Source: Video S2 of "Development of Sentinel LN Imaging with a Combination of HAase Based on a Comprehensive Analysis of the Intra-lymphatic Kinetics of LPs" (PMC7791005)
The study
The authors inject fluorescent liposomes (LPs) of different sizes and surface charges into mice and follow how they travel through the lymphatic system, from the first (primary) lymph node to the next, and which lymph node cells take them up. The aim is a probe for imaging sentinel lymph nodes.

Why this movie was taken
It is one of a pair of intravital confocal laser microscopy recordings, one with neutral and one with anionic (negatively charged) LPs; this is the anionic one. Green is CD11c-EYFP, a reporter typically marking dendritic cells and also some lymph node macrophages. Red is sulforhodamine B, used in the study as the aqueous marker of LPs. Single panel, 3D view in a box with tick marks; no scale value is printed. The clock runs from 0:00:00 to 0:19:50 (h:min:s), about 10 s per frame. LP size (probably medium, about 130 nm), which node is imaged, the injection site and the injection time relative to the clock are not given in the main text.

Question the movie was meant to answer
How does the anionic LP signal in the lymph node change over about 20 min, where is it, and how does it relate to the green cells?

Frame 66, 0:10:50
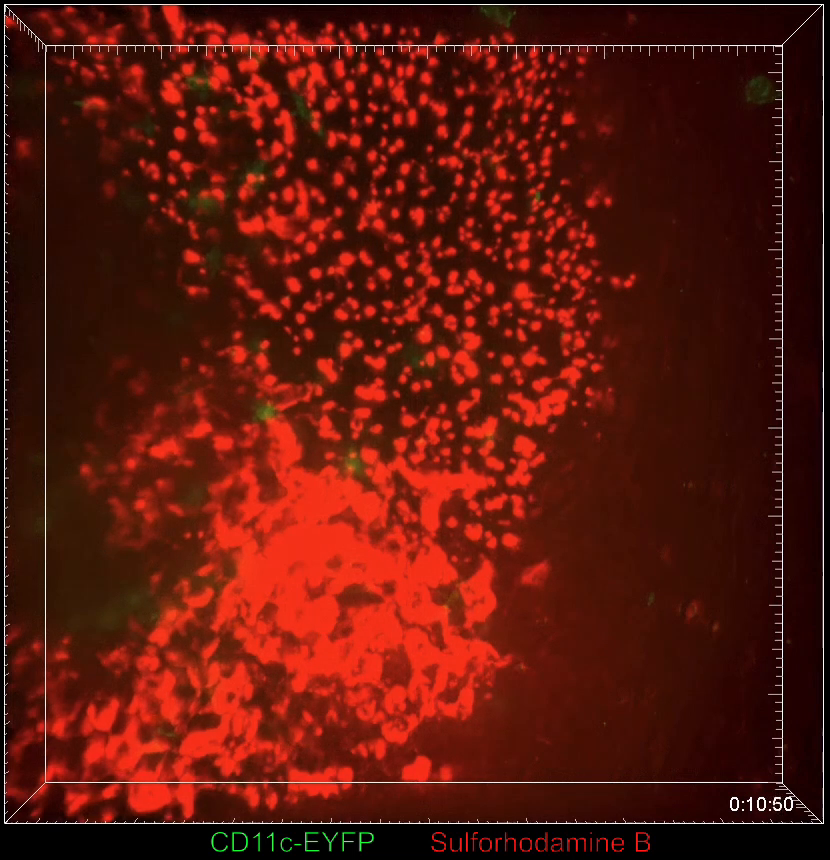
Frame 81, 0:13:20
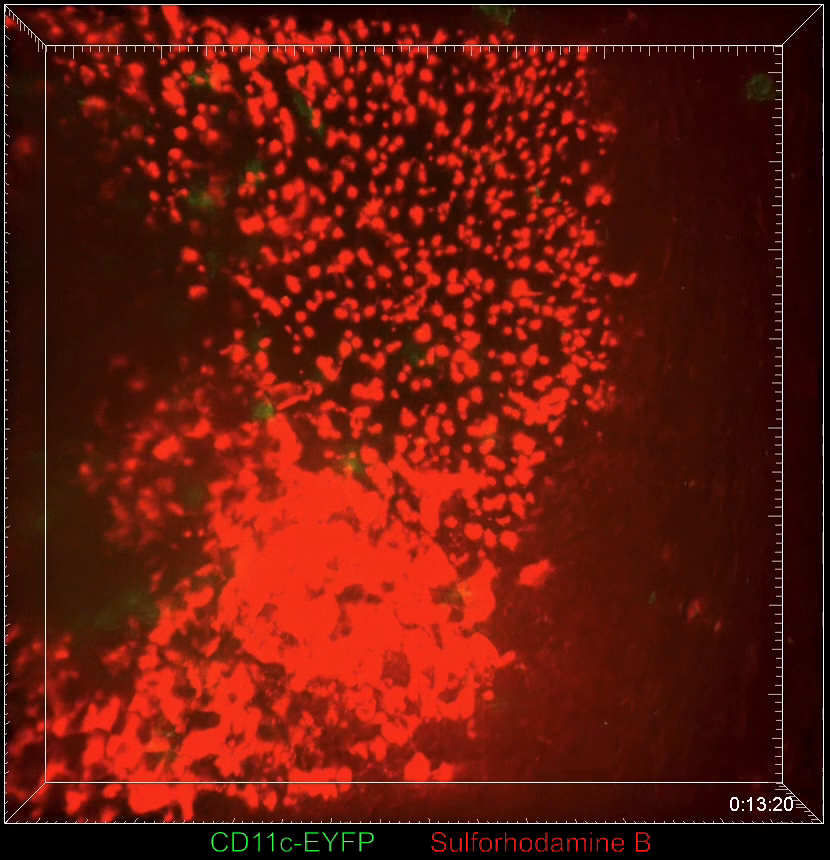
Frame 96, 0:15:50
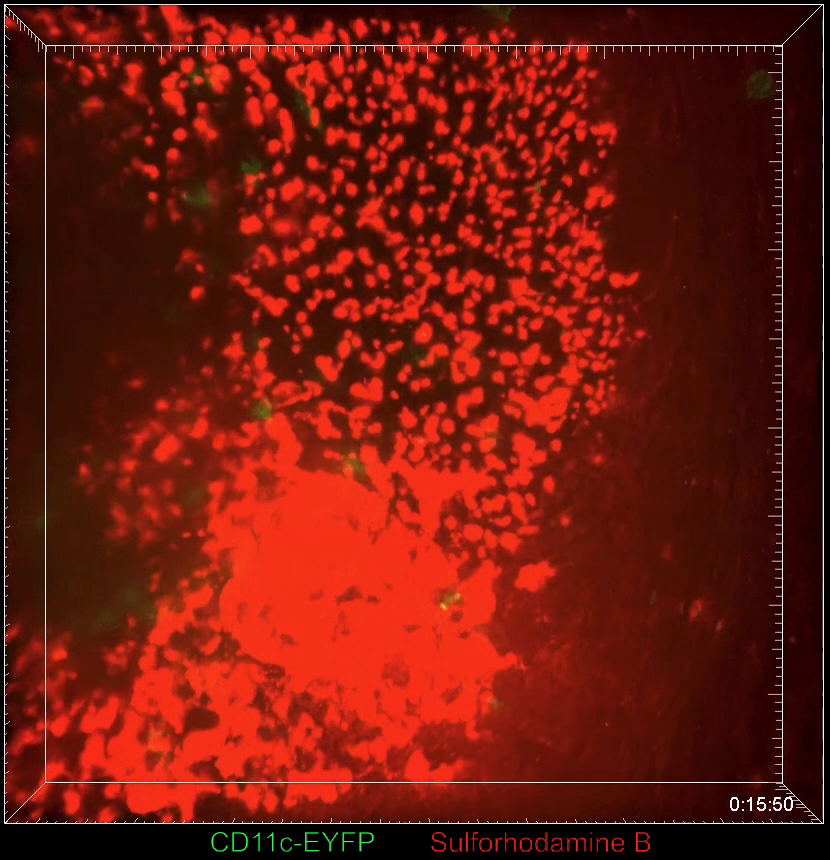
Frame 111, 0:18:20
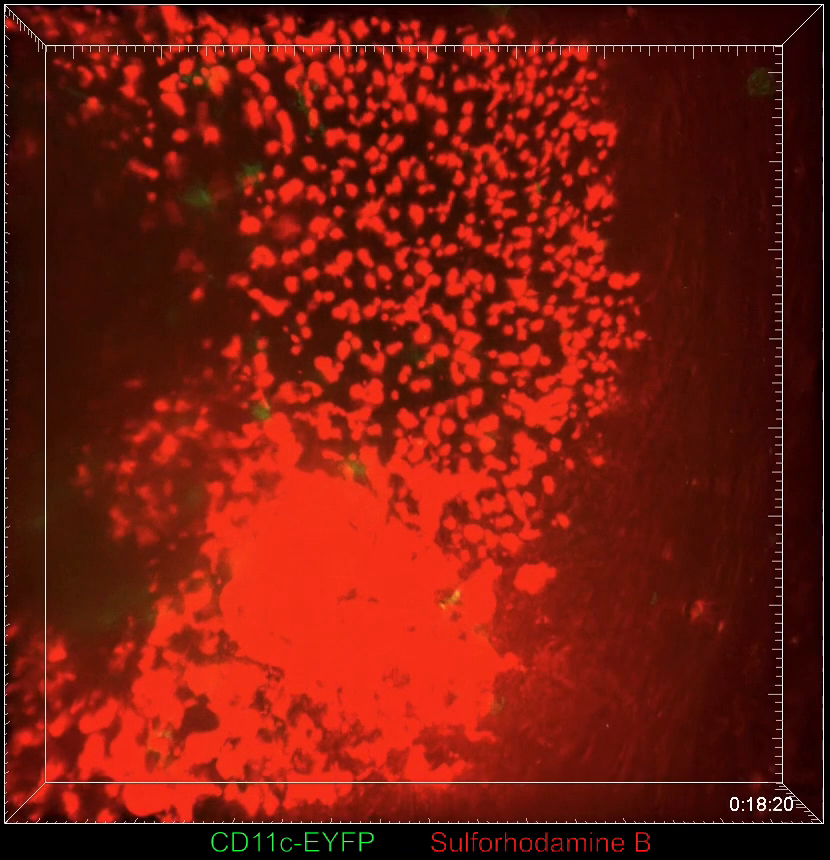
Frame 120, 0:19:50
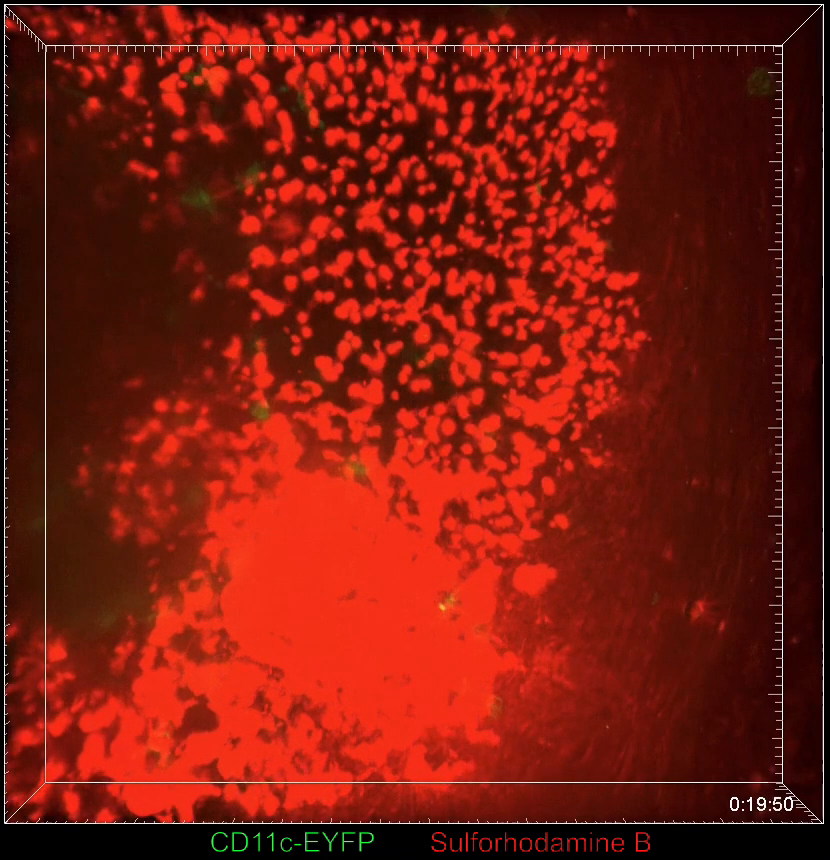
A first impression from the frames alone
A late CD11c-EYFP body appears in a gap and acquires persistent dual-signal points. Seen: a mixed patch lies beside the gap at about 0:12:20-0:13:20. An EYFP body is then clear inside the gap by 0:14:10-0:14:40, followed by bright dual-signal points that become a streak and later a compact point. Inference: this sequence fits a dendritic cell or macrophage moving onto loaded neighbours and picking up or sampling their cargo, including possible transfer between cells. Overlap in projection could imitate it.

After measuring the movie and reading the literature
Green cell crosses red network; no pickup shown
A green immune cell in a gap of the liposome-filled network looks yellow where it overlaps places already red or filling with red, so this movie gives no good evidence that it picks up liposomes.

What cannot be tested comes first. The movie gives no single planes and its red is clipped, so neither depth overlap nor a small uptake at the loaded border can be settled. I measured one gap in one movie.

A CD11c-EYFP body is in that gap. It is brightest in frames 83-95, with yellow points at its lower edge, briefly at its upper right, and later a streak. The green is genuine, since saturated red alone has a constant low green value. It is not a late arrival: faint green is there by frames 48-58, a yellow point flashes at the same border site in frames 62-64 and is gone by frame 80, and in frames 74-80 green lies over the red lobe to the right.

Does the cell acquire red cargo? I scored six yellow appearances at four sites. Red was already above 150 before green rose in all six, and at 210 or more in four, where it did not climb with green. In the other two, frame 63 and the upper point at frame 94, red rose with green, but went higher still after green left. The gap as a whole was filling: pixels never visited by green were redder than visited ones throughout. Over 30 s, red changed equally where green rose and where it did not (+0.3 +/- 1.8), while artificial cargo at 20% of the green was recovered (+7.1 +/- 1.7).

Several results count against this. The null uses a colour correction of 0.2; at 0.08 a positive +2.8 +/- 1.1 remains, and at 0.3 or more it turns negative. Green came before red in 53 of 187 dual pixels, mostly late, as the gap closed. The upper point shows a small red bump at frame 96. I therefore put overlap at about 0.75 and uptake at about 0.2.

The neutral movie has no green peak over strong red, but little red to overlap, so it is a weak control.

The paper uses the movie only to support rapid accumulation and says dendritic-cell uptake was not evaluated. Figures 5-7 and the opened supplement pages do not show this event; the supplement describes LED imaging with computational clearing. The nearest paper opened reports CD11c-high cells carrying macrophage blebs, which its authors suspect arise during preparation. A review says sinus dendritic cells can take up lymph particles.

Verdict: a real EYFP body whose 'dual-signal acquisition' is best read as overlap. Cell identity, contact, uptake and transfer are not shown.

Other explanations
1. The cell takes up or samples liposomes: about 0.2. For: repeated overlap with the loaded border, 2 of 6 appearances with rising red, positive co-change at the lowest correction, and a review stating that sinus dendritic cells can acquire lymph-borne particles. Against: 4 of 6 sites were already at 210 or more; in the other two, red rose further after green left; no red point was seen to travel with the cell.
2. Cell-to-cell transfer: about 0.03, a subset needing more. No donor loss is measurable (clipped) and there is no plane data; untested.
3. Liposome signal bleeding into green: under 0.02. Saturated red has a constant low green value and green rises and falls over steady red. Raw channels are unavailable.
4. Cell rising into the imaged depth: a variant of the best explanation. Green is faint and blurred in frames 44-60 and brighter and sharper later; nearby green cells faded at the focus/field jump in frames 15-16. Untested.

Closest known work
Nearest opened: PMC3365896 (passages). CD11c-high cells carry CD169+ macrophage blebs in suspensions and lymphocytes migrate closely along CD169+ macrophages; the authors favour acquisition during tissue preparation. Same: sinus macrophages and an apparent transfer that may be false. Differs: no liposomes; the CD11c-high evidence is flow cytometry.
PMC6413714 (review passages): sinus macrophages and sparse sinus dendritic cells can acquire lymph particles; some CD169+ cells are CD11c+. Differs: no such recording.
PMC6262026 (passages): adjuvant in sinus macrophages about 1 h after footpad dosing; debris taken up by monocytes rather than dendritic cells by 24 h. Differs in cargo and time.
Abstract only: PMC6901335, sinus macrophages pass virus-like particles to follicular dendritic cells; PMC4358226, tumour antigen captured by subcapsular macrophages.
Left as new: nothing established; only an unproven possibility of uptake by this one cell.

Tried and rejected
Unmixing with green-to-red 0.08 (text colour) gave an apparent red gain with green; 0.08-0.38 were all run and the effect vanished at 0.2 and reversed at 0.3 and above. Pre-injection slopes here (0.40-0.54) may include background colour; neutral-movie slopes at frames 60-120 are 0.22-0.25. Pixel onset order was not used as proof, since green-first pixels exist and gap filling biases it. A first neutral-movie comparison caught box tick marks and was repeated with the interior only. Four other green peaks over red at frames 60-120 were followed: green was low (G about 5-46) while red built up, so they give no independent example of either order. Size and speed are not quoted because no scale is printed.

